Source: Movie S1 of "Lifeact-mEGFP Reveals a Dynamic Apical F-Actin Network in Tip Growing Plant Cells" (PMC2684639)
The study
The authors express Lifeact-mEGFP, a live-cell actin probe, in plant cells that grow at their tips (protonemata of the moss Physcomitrella patens, and pollen tubes of lily and tobacco). They image actin in the living cells and test how the probe affects growth and how it responds to an actin-depolymerizing drug.

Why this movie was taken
It is part of the time-lapse imaging of actin in growing cells, here an untreated moss caulonemal cell, a protonemal cell type that grows by tip extension. Moss was stably transformed with Lifeact-mEGFP under the maize ubiquitin promoter; the line is not stated for this movie. The probe is the first 17 amino acids of yeast ABP140 fused to mEGFP; it binds filamentous actin and also monomeric actin, so diffuse signal need not be filaments. Single greyscale panel: bright is Lifeact-mEGFP. Laser scanning confocal, one medial optical plane, two frames per second, 0 to 179.5 s (clock printed in seconds). Scale bar 5 µm.

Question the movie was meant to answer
How is actin distributed in the medial plane of a growing caulonemal cell, and does that distribution change over about three minutes?

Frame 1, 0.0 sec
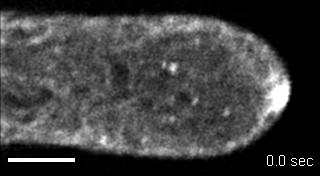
The apical caulonemal cell extends its filament by adding membrane and wall almost exclusively at its dome, while the wall on the flanks has largely stopped expanding. Other work on moss protonemata shows that this growth needs actin, with formins and class XI myosins helping to focus secretory vesicles at the tip. Lifeact-mEGFP reports where actin sits in the medial plane. The movie tests whether that arrangement holds steady or is rebuilt over three minutes, a period in which a caulonemal cell typically advances only about a micrometre.

At the start the cell is strongly polarized: actin is concentrated in a cap about 2 µm across against the apical membrane, set slightly to one side of the dome's midpoint. Fine extensions run from it along the cortex and a short way inward, so at least part of it is probably filamentous; its core is saturated, which hides internal structure. A weaker cortical layer lines both flanks. The subapical interior carries a dim haze, probably monomer plus unresolved filaments, and a few bright puncta that could be small actin patches or filaments crossing the plane. Dark gaps further back are probably organelles or vacuole excluding the probe. One frame cannot yet show growth or turnover.

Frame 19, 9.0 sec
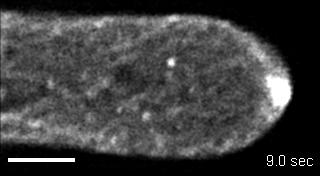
The actin cap at the apex is being rebuilt within seconds while staying anchored to the tip membrane. It begins as a core with short rays reaching into the cytoplasm, then fills in by 9 s to a denser, blunter mass, its saturated area about half as large again and a few tenths of a micrometre nearer the dome's midpoint. Local polymerization, probably by membrane-associated nucleators such as formins, combined with disassembly or bundling of the rays could do this. Filaments moving into the plane could also contribute, and saturation hides how much actin was gained.

Behind the cap, one bright punctum lasts the whole interval, wandering about 0.4 µm away from the tip and back again. It is therefore a persistent but loosely held structure, perhaps a small actin aggregate or a probe-coated organelle. Other puncta come and go within seconds, through either turnover or movement out of the plane. Faint oblique strands, probably fine filaments or bundles, change between moments. The dome advances by less than 0.1 µm, as expected over so short a time.

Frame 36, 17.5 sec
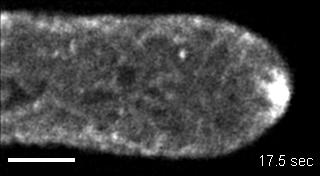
The apical cell keeps its actin cap in place while the cap's inner face is remodelled every second or two. The compact block at 9 s grows a pointed, then rounded outline by 12 s, is jagged again by 13 to 14.5 s, and by 17.5 s has a fainter inward lobe and arms spreading along the apical cortex. The cap is thus probably a dynamic meshwork, with filaments nucleated near the membrane and then severed, bundled or pulled by myosin. Out-of-plane movement could also contribute, and the saturated core prevents any claim about total actin.

The subapical punctum now creeps about 0.5 µm tipward by 13 s, fades, and a similar spot appears further on at 17.5 s, probably the same structure re-entering the plane. By contrast, a cortical spot on one flank stays put for several seconds, as if tethered, and a round organelle-like gap barely moves. The dome has advanced only about 0.1 µm since the start.

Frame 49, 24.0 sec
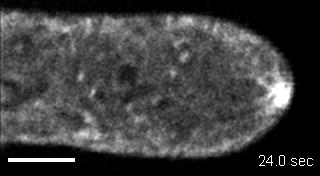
The apical cell holds its actin cap at the same membrane site while shrinking it: the densely labelled area falls by about a third, and the saturated core, spread along the apical cortex at 17.5 s, is rounder by 24 s. The arm along one flank is still prominent at 21 s, then weakens. On the other side, an inward arm and a cortical arm repeatedly frame a dark pocket about half a micrometre wide. It blurs at 22 s but is clear again by 24 s, so this probably reflects actin wrapping around or passing beside a small organelle or vesicle cluster, though a simple gap in the meshwork would look the same.

The subapical punctum now pauses for the whole interval, broadening and dimming as other spots appear nearby. Its motion is therefore intermittent, which fits stop-and-go transport or drift through the plane. Further back, a short strand reaches inward from the flank cortex by 22 to 24 s, perhaps a new or newly in-plane bundle. The dome has advanced about 0.15 µm since the start.

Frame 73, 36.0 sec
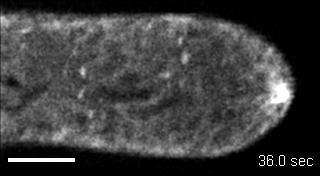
The subapical cytoplasm now shows its actin being remodelled around organelles, while the apical cap stays anchored but shrinks further, to about half the densely labelled area it had at 17.5 s. From 26 s, fine strands appear between elongated dark gaps, and by 36 s one forms a shallow curve about 3 µm long between two of them. These are probably filament bundles threading between organelles or vacuole strands, though probe-filled cytoplasm squeezed between such bodies would look similar. The round gap persists to about 34 s, then becomes indistinct as the gaps change shape, probably by shifting out of the plane.

One punctum nearer the tip brightens abruptly by 30 s, stays within a few tenths of a micrometre of its position, then dims and elongates by 36 s. A faint strand leads from it toward the flank cortex at 34 s, so it may be a bundle crossing the plane rather than a carried particle; local polymerization is also possible.

The cap's dark pocket gives way to diffuse signal, weakening the idea of a lasting enclosed organelle. The dome has advanced about 0.2 µm since the start, roughly 0.35 µm per minute, which is probably growth, though slow drift of the whole cell is not excluded.

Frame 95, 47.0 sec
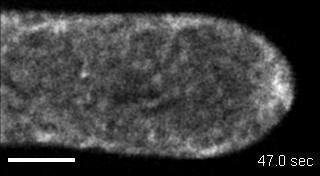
The apical cell now largely loses its dense actin cap. Until 39.5 s the saturated core persists, with filament-like rays converging on it from the flank cortex. Within the next 2 s it dims and spreads, and after a partial refocusing at 45 s it remains a loose, streaky meshwork along the apical cortex. Its brightest part is now about half a micrometre nearer the dome's midpoint. Severing and depolymerization outpacing nucleation could explain this, as could dispersal of filaments along the cortex. The cap may also have left the plane, though the cell outline barely changes, and the drop is too fast and local for bleaching. So the anchored cap described earlier is a transient state, at least in this plane.

Subapically, an oblique strand links two puncta at 38 to 39.5 s, supporting the bundle interpretation. The strand then disappears, leaving one punctum that fades by 47 s. The dome keeps advancing, reaching about 0.25 µm in all, so its advance does not stop within seconds of the cap dispersing.

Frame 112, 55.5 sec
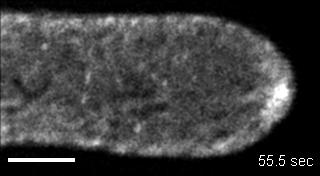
The apical cell rebuilds its actin cap about 10 s after losing it, close to its former site. At 50 s actin is still a weak, streaky layer along the apical cortex. From 51 s it concentrates just off the dome's midpoint, forms a dense cortical bar by 52.5 s, then gains arms and by 55.5 s a saturated core with an inward strand 1 to 2 µm long. Renewed nucleation by formins that stayed at the membrane could explain this, as could myosin gathering existing cortical filaments. The recovery confirms that the earlier loss was not bleaching; return to the focal plane is less likely with the outline unchanged, but not excluded. One loss and recovery does not establish an oscillation.

Behind the tip, a punctum stays nearly still, then creeps tipward about 0.3 µm and fades. Its speed, just under 0.1 µm per second, is in the range of organelles in other moss caulonemata, which move at 0.03 to 0.08 µm per second without streaming [PMC3476433], so transport and drift both remain possible. A thin strand reaching inward from the flank at 50 s is gone a second later, while the elongated organelle-like gaps persist. The dome has advanced nearly 0.3 µm since the start.

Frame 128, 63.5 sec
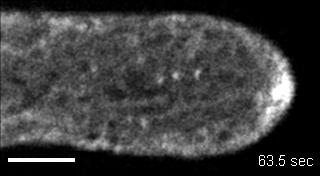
The apical cell not only keeps its rebuilt actin cap but spreads it along the membrane. At 57 to 58 s the cap is a compact core with short rays converging on it, and the inward strand seen at 55.5 s has faded. From 59.5 s the core enlarges, and by 62 to 63.5 s dense actin forms a crescent on both sides of the dome's midpoint, with a saturated core roughly twice as long as at 55.5 s. Nucleation over a wider patch of membrane probably exceeds disassembly here; filaments spreading along the cortex, or moving into the plane, could also contribute.

Subapically, three puncta line up along the cell's long axis by 61 s and barely move through 63.5 s; the one nearest the tip was already faintly present at 58 s. They may be actin structures held along one unresolved longitudinal bundle, or separate bundles crossing the plane. Staying still for so short a time does not exclude carried organelles, which in moss caulonemata move slowly and with low persistency [PMC3476433]. The dome has advanced about 0.3 µm since the start.

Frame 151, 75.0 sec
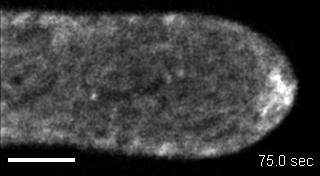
The apical cell takes its actin cap to a new maximum, then dismantles it for a second time. Cap actin grows into a continuous bar about 4 µm long by 67.5 s and covers the largest area near 68.5 s, with an arm trailing along one flank. The core shortens from 71 s, and by 75 s only a streaky meshwork with a small bright remnant remains. Disassembly has probably overtaken nucleation again, though some filaments may have left the plane.

During the decline, a strand 2 to 3 µm long stands about 1 µm inside the membrane at 73 s, and a shorter one persists at 75 s. Cortical filaments may be released and pulled inward by myosin; new bundles are also possible. A repeated build-and-loss cycle makes recurrence plausible, but its regularity is untested.

The row of three puncta breaks up by 67.5 s, weakening the idea of a lasting bundle. At 71 to 73 s, actin curves around a dark gap, probably bordering an organelle. The dome has advanced nearly 0.4 µm since the start.

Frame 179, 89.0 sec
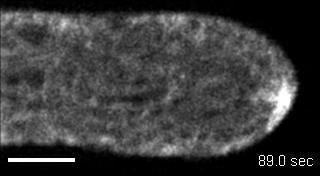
The apical cell rebuilds its actin cap, this time from a remnant that never fully dispersed, so the second "dismantling" was only partial. By 77.5 s the inner strand has gone and actin lies closer to the membrane, with a sharp streak along one flank of the dome at 79.5 s. A compact core forms at the membrane by 82 s as the flank streak weakens. It grows after 84.5 s, and by 89 s is a dense crescent about 3 µm long, skewed toward that flank, with a strand reaching 1 to 2 µm inward. Renewed membrane-associated nucleation, perhaps with gathering of cortical filaments, probably drives this; movement into the plane could add signal.

Subapically, a thin, beaded strand about 6 µm long extends from the flank cortex past the persistent elongated gap at 86.5 s, though absent 2 s earlier, and is fragmentary by 89 s. It is probably a bundle that briefly swept into the plane; very fast assembly is possible. The dome has advanced about 0.4 µm since the start, now more slowly than in the first half minute.

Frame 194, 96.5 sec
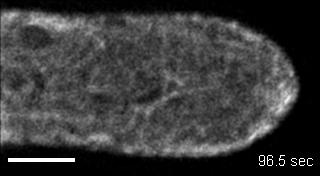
The apical cell dismantles its actin cap for a third time, more gradually than the roughly 2 s collapse near 40 s. The inward strand weakens by 90 s while the core stays dense. The core then shrinks from 91.5 s, thins to a streak against the membrane by 94 s, and is a loose cortical meshwork by 96.5 s. Actin along the adjoining flank of the dome strengthens from 91.5 to 94 s, and the opposite shoulder also brightens by 93 s. Some filaments are therefore probably spreading along the cortex as disassembly overtakes nucleation, though separate flank assembly or loss from the plane could contribute. Major declines began near 40, 70 and 91 s, so build-and-loss recurs, but not at clearly even intervals.

Subapically, a short strand beside the elongated gap at 93 s becomes a branched strand several micrometres long by 96.5 s. This is probably bundles bordering an organelle, newly assembled or newly in plane. The dome has advanced about 0.45 µm since the start.

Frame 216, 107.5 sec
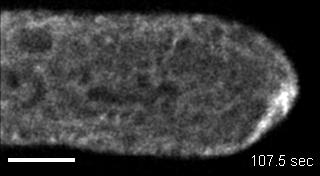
The apical cell leaves its apex sparse for about 10 s, with only a small focus at the membrane, then rebuilds its actin cap from two sites. Actin concentrates into a membrane streak just off the dome's midpoint by 98.5 s and a compact core by 100 s, then flattens against the membrane at 102 to 104 s without gaining area. Meanwhile a second focus strengthens 2 to 3 µm away along the same flank. It is distinct at 105.5 s, and by 107.5 s both have joined into a dense oblique band about 4 to 5 µm long. Nucleation at separate membrane patches, with filaments growing or bundling between them, would probably give this; flank filaments gathering, or entering the plane, could too. The opposite shoulder stays weak, so the cap is strongly asymmetric.

Subapically, the branched strand straightens beside the elongated gap by 100 s, then fragments and is lost by 104 s. A thin strand from the opposite flank recurs at nearly the same place from 98.5 s, suggesting a more persistent bundle moving slightly through the plane. The dome has advanced just under 0.5 µm since the start, more slowly now than during the first minute.

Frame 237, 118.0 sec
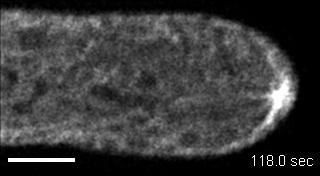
The apical cell keeps its actin cap through this interval but reorganizes it from a flank-skewed band into a star-like focus. By 109 to 111 s the core is compact and saturated just off the dome's midpoint, while the second focus on the flank fades to a tail, so that site did not persist as a separate center. Actin thickens again along this flank at 113 s, and a streak appears on the weak opposite shoulder by 114.5 s. By 116 s that streak is a thin strand over 2 µm long, standing inside the membrane and meeting the core.

At 118 s the core has arms on both sides, a faint ray reaching 1 to 2 µm inward, and a center roughly half a micrometre deeper than at 111 s. Bundling of cortical filaments and myosin pulling probably draw them together and off the membrane; filaments newly nucleated or entering the plane could look similar.

Subapically, the flank strand is lost, while the elongated gap persists. The dome shows no resolvable advance in these 10 s.

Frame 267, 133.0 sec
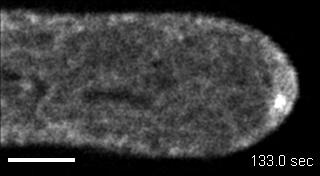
The apical cell loosens its actin focus, rebuilds it at the membrane, then begins dismantling it again, all within 15 s. The star opens into a meshwork by 120.5 s and shrinks to a small core by 123 s, while an inward ray persists. Actin refocuses by 125.5 s and forms a dense bar against the membrane at 128 s. By 130.5 s the bar has split into a thin membrane layer and a brighter inner mass, and by 133 s a spot under 1 µm wide remains, about 1 µm inside the apex amid diffuse signal. Filaments probably detach and bundle inward as disassembly outpaces nucleation; filaments tilting out of the plane could look similar. Neither decline clears the tip, so recurrent remodelling fits better than a regular all-or-none cycle.

Subapically, a punctum at the tipward end of the elongated gap shifts by less than a micrometre from 123 to 129 s, then fades. It may be actin tethered to an organelle, or a bundle crossing the plane. The dome has advanced a little over 0.5 µm since the start.

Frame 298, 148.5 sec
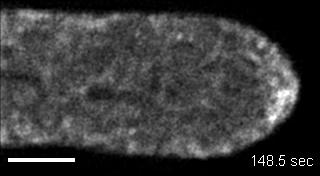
The apical cell rebuilds its actin cap from the small inner spot left at 133 s, then loosens it again. By 135.5 s actin joins that spot to the apical membrane, and by 138 s it forms a dense oblique bar about 2.5 µm long. A tail runs back along the adjoining flank, clearest at 141 s. Filaments nucleated at the membrane and bundled with the surviving focus would probably give this; flank actin gathering into it, or entering the plane, could too.

The tail weakens as the core compacts at 143.5 s. By 146 s the core opens around a dark pocket about 0.5 µm wide, and by 148.5 s it is a dimmer, granular meshwork. Severing or disassembly has probably overtaken assembly; a vesicle cluster could also have parted the filaments.

Subapically, a punctum beside the opposite flank barely moves from 141 to 146 s, though it dims midway, probably a tethered patch or crossing bundle. The darkest part of the elongated gap shortens from about 5 to 2 µm, probably as an organelle tilts or leaves the plane. The dome has advanced nearly 0.6 µm since the start.

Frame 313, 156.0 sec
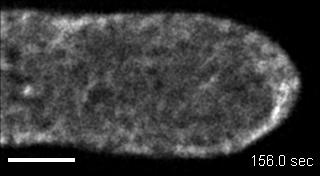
The apical cell briefly refocuses its actin cap, then draws it out into a long band along one flank. The meshwork condenses by 151 s into a bright core about 2 µm long, smaller and dimmer than earlier caps, with fine streaks from the opposite shoulder converging on it at 152 s. From 153.5 s the core narrows as actin along the adjoining flank strengthens, and by 156 s the two form a nearly continuous band 5 to 6 µm long. Its apical part lies roughly 1 µm inside the membrane, while its rear follows the cortex. Bundling and sliding of cap filaments along the cortex would probably give this; separate assembly on the flank, or filaments entering the plane, could too.

Subapically, a thin strand reaches inward about 5 µm from the opposite flank at 153.5 s, then tilts and breaks into short oblique segments by 156 s, fitting a bundle swinging through the plane, though severing is possible. The dome has advanced about 0.6 µm since the start.

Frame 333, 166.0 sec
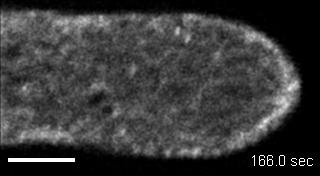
The apical cell spreads its flank-skewed actin band into a thin cortical layer around the dome, with no new compact core. By 157.5 s the band's apical part lies against the membrane again, and by 159.5 s it is a sharp streak running from the flank to the apex. Actin parts around a dark pocket about 0.5 µm wide at 161 s, closes into a crescent at 162.5 s, and by 166 s is dimmer and more even across both shoulders. Filaments probably redistribute along the cortex while the dense focus disassembles; assembly on the weaker shoulder, or loss from the plane, could contribute.

Subapically, a strand about 5 µm long reaches inward from the opposite flank at 157.5 s, and a second lies nearer the tip by 159.5 s. Both fade by 161 s, but a strand about 4 µm long reappears near the second's position at 163.5 to 164.5 s, then fades again. Puncta at the first strand's cortical end persist to 166 s, shifting about half a micrometre or less. These fit cortex-anchored bundles drifting in and out of the plane, though renewed assembly is possible and slow-moving organelles are not excluded. The dome has advanced about 0.6 µm since the start.

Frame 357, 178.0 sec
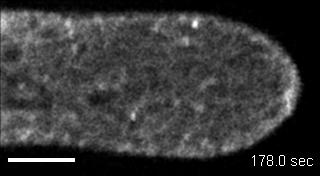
The apical cell keeps its actin as a thin cortical layer and does not rebuild a large, dense cap, making this its longest spell without one. Small foci still form: a bright spot at the apex by 168 s with a faint ray inward, then two layers around a narrow dark pocket at 170 s. A short focus just off the dome's midpoint strengthens from 174 to 176 s, and by 178 s is a membrane streak about 2 µm long as both shoulders dim. Nucleation probably continues locally but is outpaced by disassembly; filaments leaving the plane could also lower the signal, but bleaching cannot explain it, because the interior haze holds steady while the tip dims.

Paired puncta near the flank dim by 170 s and reappear at 174 to 178 s within about 1 µm, fitting a cortex-anchored bundle re-entering the plane, though new patches are possible. The elongated gap persists.

Over three minutes, actin thus stays enriched at the apex while its form is repeatedly rebuilt, as the dome advances by about 0.65 µm.

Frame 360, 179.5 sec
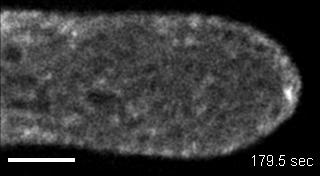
The apical cell starts to gather its thin cortical actin layer into a new focus as the movie ends. The membrane streak evens out along the dome by 178.5 s, brightens locally just off the midpoint at 179 s, and by 179.5 s holds a compact spot about 1 µm long, while one shoulder also becomes brighter and more granular. Local nucleation, or bundling of cortical filaments, probably drives this; filaments entering the plane could look the same. The movie stops before showing whether a full cap follows.

Subapically, the bright punctum near the flank stays put to 178.5 s, then dims within half a second, and a second one deeper in the cytoplasm gives way to a brief pair of spots. Bundles crossing the plane, or rapid turnover, would fit.

In this plane, then, apical enrichment is the constant, while the cap's density and shape change within seconds at irregular intervals. The dome has advanced about 0.65 µm over the whole movie, but too slowly to show whether individual cap changes alter growth.

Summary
The caulonemal cell extends at its apex, where other work shows that actin, formins and myosin XI are needed for growth and for carrying secretory vesicles to the tip [PMC6473103]. Lifeact-mEGFP reports a persistent apical enrichment, weaker cortical actin along the flanks and a dim interior with transient puncta and strands. The dense cap is present at 0 s, shrinks by about half from 17 to 30 s, disperses within about 2 s near 40 s, and returns by 55.5 s. It peaks near 68.5 s, declines by 75 s, partly re-forms by 89 s, and loosens by 96.5 s. The apex stays sparse until about 105 s, then actin forms a band by 107.5 s and a star-like focus by 118 s. Rebuilding and loosening continue until a thin cortical layer dominates from 166 s, with a small focus at 179.5 s. Shifting nucleation, severing and bundling probably drive this, although filaments crossing the plane could contribute.

The dome advances progressively by about 0.65 µm over the movie, at roughly 0.35 µm per minute in the first 36 s and 0.1 to 0.15 µm per minute after 90 s. This is probably growth, but no fixed wall landmark excludes axial drift, and the flank outlines behind the dome shift sideways by 0.1 to 0.2 µm.

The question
The movie answers this partly: clearly for the pattern in this plane, less so for its cause. Actin is concentrated at the apex, usually to one side of the dome's midpoint, with a thinner cortical layer and a sparse, changing subapical population. This enrichment persists, but its form changes within seconds: a saturated cap at 0 s, loose meshwork at 47 s, crescent at 89 s, granular meshwork at 148.5 s, and thin layer with a small focus at 179.5 s. The apical signal also weakens overall, from about 2.3 times the interior to about 1.4 times, while the interior loses only about 10%. That decline and the recoveries show that bleaching is not the main cause. Saturation, one optical plane and probe binding to monomer prevent measurement of total filament turnover. One cell cannot show how general this is, although other work also describes a dynamic F-actin cluster at the caulonemal apex [PMC3476433].

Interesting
1. The cap disperses and re-forms repeatedly at irregular intervals. This could reflect competition between nucleation and severing. I am confident of the changes in this plane, not of the mechanism. Fast volumetric imaging, with formin or ADF/cofilin perturbation, would test it.

2. The dome's advance slows about two- to threefold during the movie, as the cap on average weakens, yet it does not stop when the cap disperses near 40 s. Growth may average over cap changes and track actin only over minutes; light stress, or drift settling down, could give the same slowing. Confidence in the slowing is good, but low for any link to actin, since both simply decline once. Longer recordings with wall-attached beads and a vesicle marker could correlate cap density with extension and secretion.

3. The dense cap favours one side of the dome, and dark pockets about 0.5 µm wide repeatedly appear within it. The bias could mark a steering site, and the pockets vesicle clusters. I am fairly sure of the bias in this plane but not of either meaning. Three-dimensional imaging during turning would test steering; a RabA or exocyst marker would test the pockets.

